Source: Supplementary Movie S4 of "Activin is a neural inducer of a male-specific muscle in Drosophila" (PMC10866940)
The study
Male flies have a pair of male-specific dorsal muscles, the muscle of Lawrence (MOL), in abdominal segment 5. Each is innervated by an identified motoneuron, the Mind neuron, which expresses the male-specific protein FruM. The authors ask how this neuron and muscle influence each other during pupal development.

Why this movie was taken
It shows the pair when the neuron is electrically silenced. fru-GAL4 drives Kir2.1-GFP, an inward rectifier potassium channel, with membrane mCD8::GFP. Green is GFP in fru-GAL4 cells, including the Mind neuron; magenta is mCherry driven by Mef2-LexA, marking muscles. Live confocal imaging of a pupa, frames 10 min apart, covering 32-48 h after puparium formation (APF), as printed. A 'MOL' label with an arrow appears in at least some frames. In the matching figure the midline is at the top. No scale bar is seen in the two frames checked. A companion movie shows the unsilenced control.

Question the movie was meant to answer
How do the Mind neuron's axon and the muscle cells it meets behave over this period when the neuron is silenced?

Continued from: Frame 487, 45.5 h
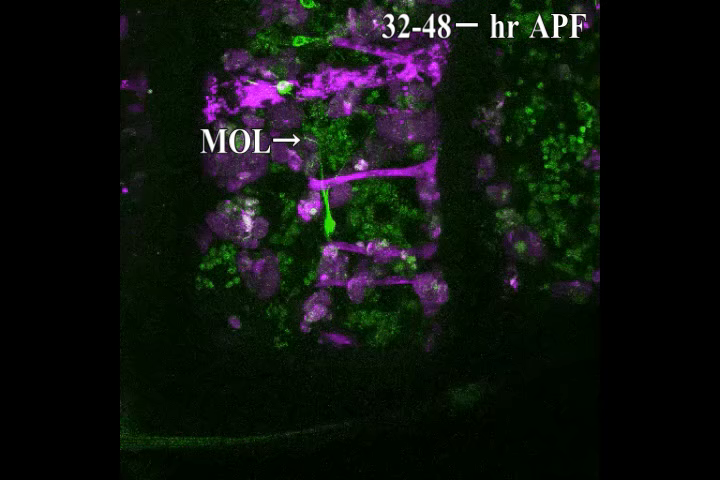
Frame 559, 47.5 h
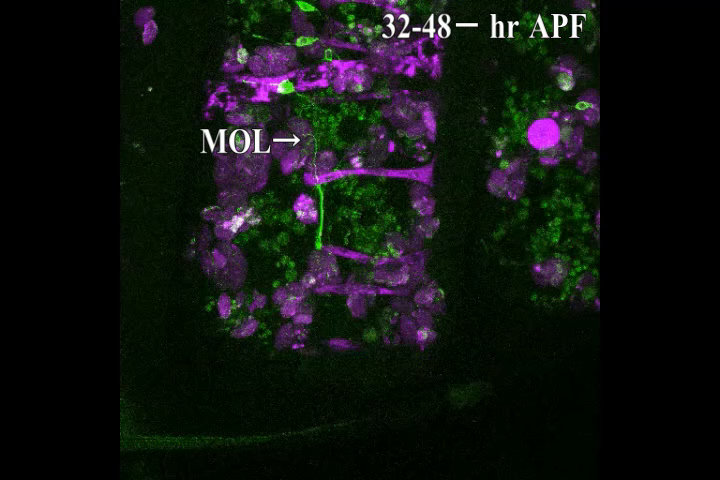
The silenced axon keeps drawing its terminal back from the neighbouring myotube, but stays tethered to it. The bulb travels from just over halfway to about four-fifths of the way toward the next lateral myotube by 47.0 h, shrinking from about 46 h, and ends as a small swelling at that muscle's near end. The two thin strands behind it become one even cable still joined to the neighbour's foot. Membrane is probably flowing back toward the cell body while the trailing neurite persists; part of the shrinkage may be the bulb passing below the imaged depth, since no axon is visible further laterally.

No MOL regrows. A thin, beaded process still enters its vacated territory and hooks near its tip at 47.5 h, and a diagonal process leaves the foot in most frames until 47.3 h. A bipolar GFP-positive cell on the larval muscle also sends a fine process laterally toward this territory from about 46.3 h, so not every fine process there need belong to the Mind neuron. The neighbour stays intact, anchored and flared at both ends.

The next lateral myotube shortens from its far end, and the broad presumed larval muscle becomes more gapped. In the adjacent segment, a large, smooth Mef2-positive sphere drifts in from 45.8 h, probably a rounded-up larval muscle fragment, consistent with ongoing histolysis beyond the MOL.

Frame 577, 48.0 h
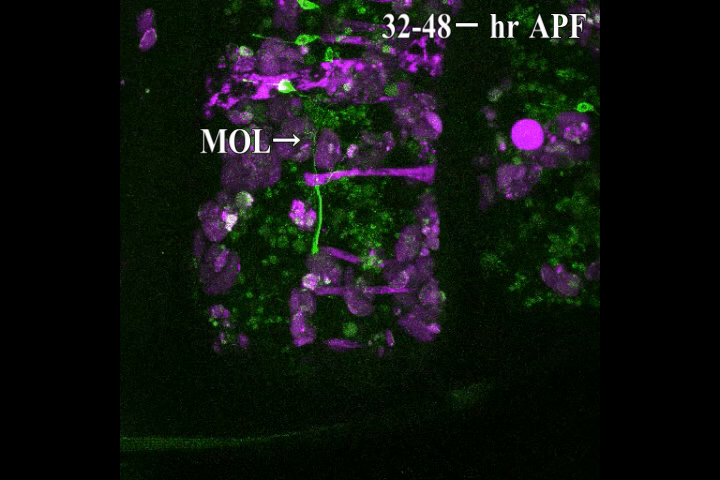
The system has settled into a muscle-less outcome: the silenced Mind axon survives, drawn back to a cable on the neighbouring myotube, and no MOL fibre re-forms. Over this last half hour the cable between the next lateral myotube and the neighbour's foot shows little further retreat. The swelling at its lateral end is now hardly wider than the cable, so the retracting bulb has either emptied or passed out of the imaged depth, and the trailing neurite is what remains.

Beyond the foot, one hair-fine process still enters the MOL's former territory. Its hooked tip is fainter by 48.0 h, and a short diagonal process reappears beside it, so weak exploration probably continues without a stabilising target. From 47.7 h the fine process of the bipolar GFP-positive cell on the larval muscle runs close to the same course, so the two may be meeting, and their ends cannot be told apart.

The neighbour remains straight and anchored at both ends, so muscle can persist next to this axon. Rounded Mef2-positive cells, probably debris-laden phagocytes, keep shifting along the segment edges, while the large sphere drifts intact. This pupa alone cannot show whether silencing caused the MOL's loss.

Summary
In this male-specific neuromuscular pair, nerve and muscle meet normally enough to make contact, but neither builds on it. At 32 h, the axon of the Kir2.1-expressing Mind neuron already explored among Mef2-positive myotubes with loose filopodial tufts. By 35.2 h, its branches had concentrated on the labelled MOL and a neighbouring myotube, probably because adhesion stabilised them. Its processes along the MOL reached furthest at about 36 h, roughly a third of the muscle's length, and terminals then cycled between spiky and compact forms.

The MOL failed in steps. Between 37.5 and 38.5 h it narrowed to less than half its width while the axon still held it. From about 38.7 h the terminal slipped back along the shaft, reaching the neighbour's foot near 41 h. At 41.7 h the MOL came loose, recoiled from both ends and by 42.0 h was a compact body. The axon's bulk then crossed the neighbour's foot, paused until about 44.5 h and moved on laterally as a shrinking bulb, leaving a cable and hair-fine processes at 48 h. The neighbour stayed anchored. Spindle-shaped muscle-lineage cells moved near axon and myotubes, but no fusion was confirmed.

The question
The movie answers this clearly for visible behaviour: early contact (32.0-35.2 h), MOL thinning (37.5-38.5 h), stepwise axon withdrawal (38.7-47 h) and MOL collapse (41.7-42.0 h) with no regrowth. In the unsilenced control movie, Mef2-positive cells crowd around the axon, its branches run along most of a broad MOL by about 38-41 h, and both persist to 48 h. The supplement likewise describes this movie as Mind axon retraction and MOL degeneration after silencing. Outgrowth and first contact therefore do not need normal firing, whereas spreading along the MOL and maintaining the pair probably do. Denervation at the onset of metamorphosis thins adult dorsal abdominal muscles, and innervation is required for the male-specific ones [PMC7190187], which fits a loss of nerve support. The order is not simply nerve first, since the muscle thinned before the terminal left; a weak signal from a still-attached axon, or a failing muscle releasing it, could both explain that. One pupa of each kind, firing unmeasured, and limits of focus and depth leave cause unproven.

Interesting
1. The neighbouring myotube outlives the MOL, though the axon contacts both. In the control the reverse is seen: the muscle beside the MOL fades to a thin remnant by 48 h while the MOL endures. Muscles may differ in their need for this nerve, or other motoneurons without GFP may support the neighbour. Lateral myotubes shrink in both movies, so that loss need not come from silencing. Ablating the Mind neuron at 38 h while labelling all motor axons would test this.

2. The broad presumed larval muscle changes from a granular band to a gapped, ragged one by 48 h but is not wholly lost. It may be a dorsal internal oblique muscle, which atrophies by autophagy, regrows and survives into the adult [PMC4785973], rather than dying. My confidence is moderate. Autophagy and caspase reporters would separate these possibilities.

3. A GFP-positive cell appears on the larval muscle as a faint ring from about 41.3 h, fills in by 44 h and becomes bipolar; others follow near the midline and in the adjacent segment. A similar cell appears in the control at about 42 h, so this is probably normal onset of fru-GAL4, perhaps in sensory neurons. Its fine process approaches the Mind neuron's by 48 h, which makes the last fine processes hard to assign. Elav staining, a FruM antibody and single-cell labelling would help, including a check on whether Kir2.1 affects more than the Mind neuron.

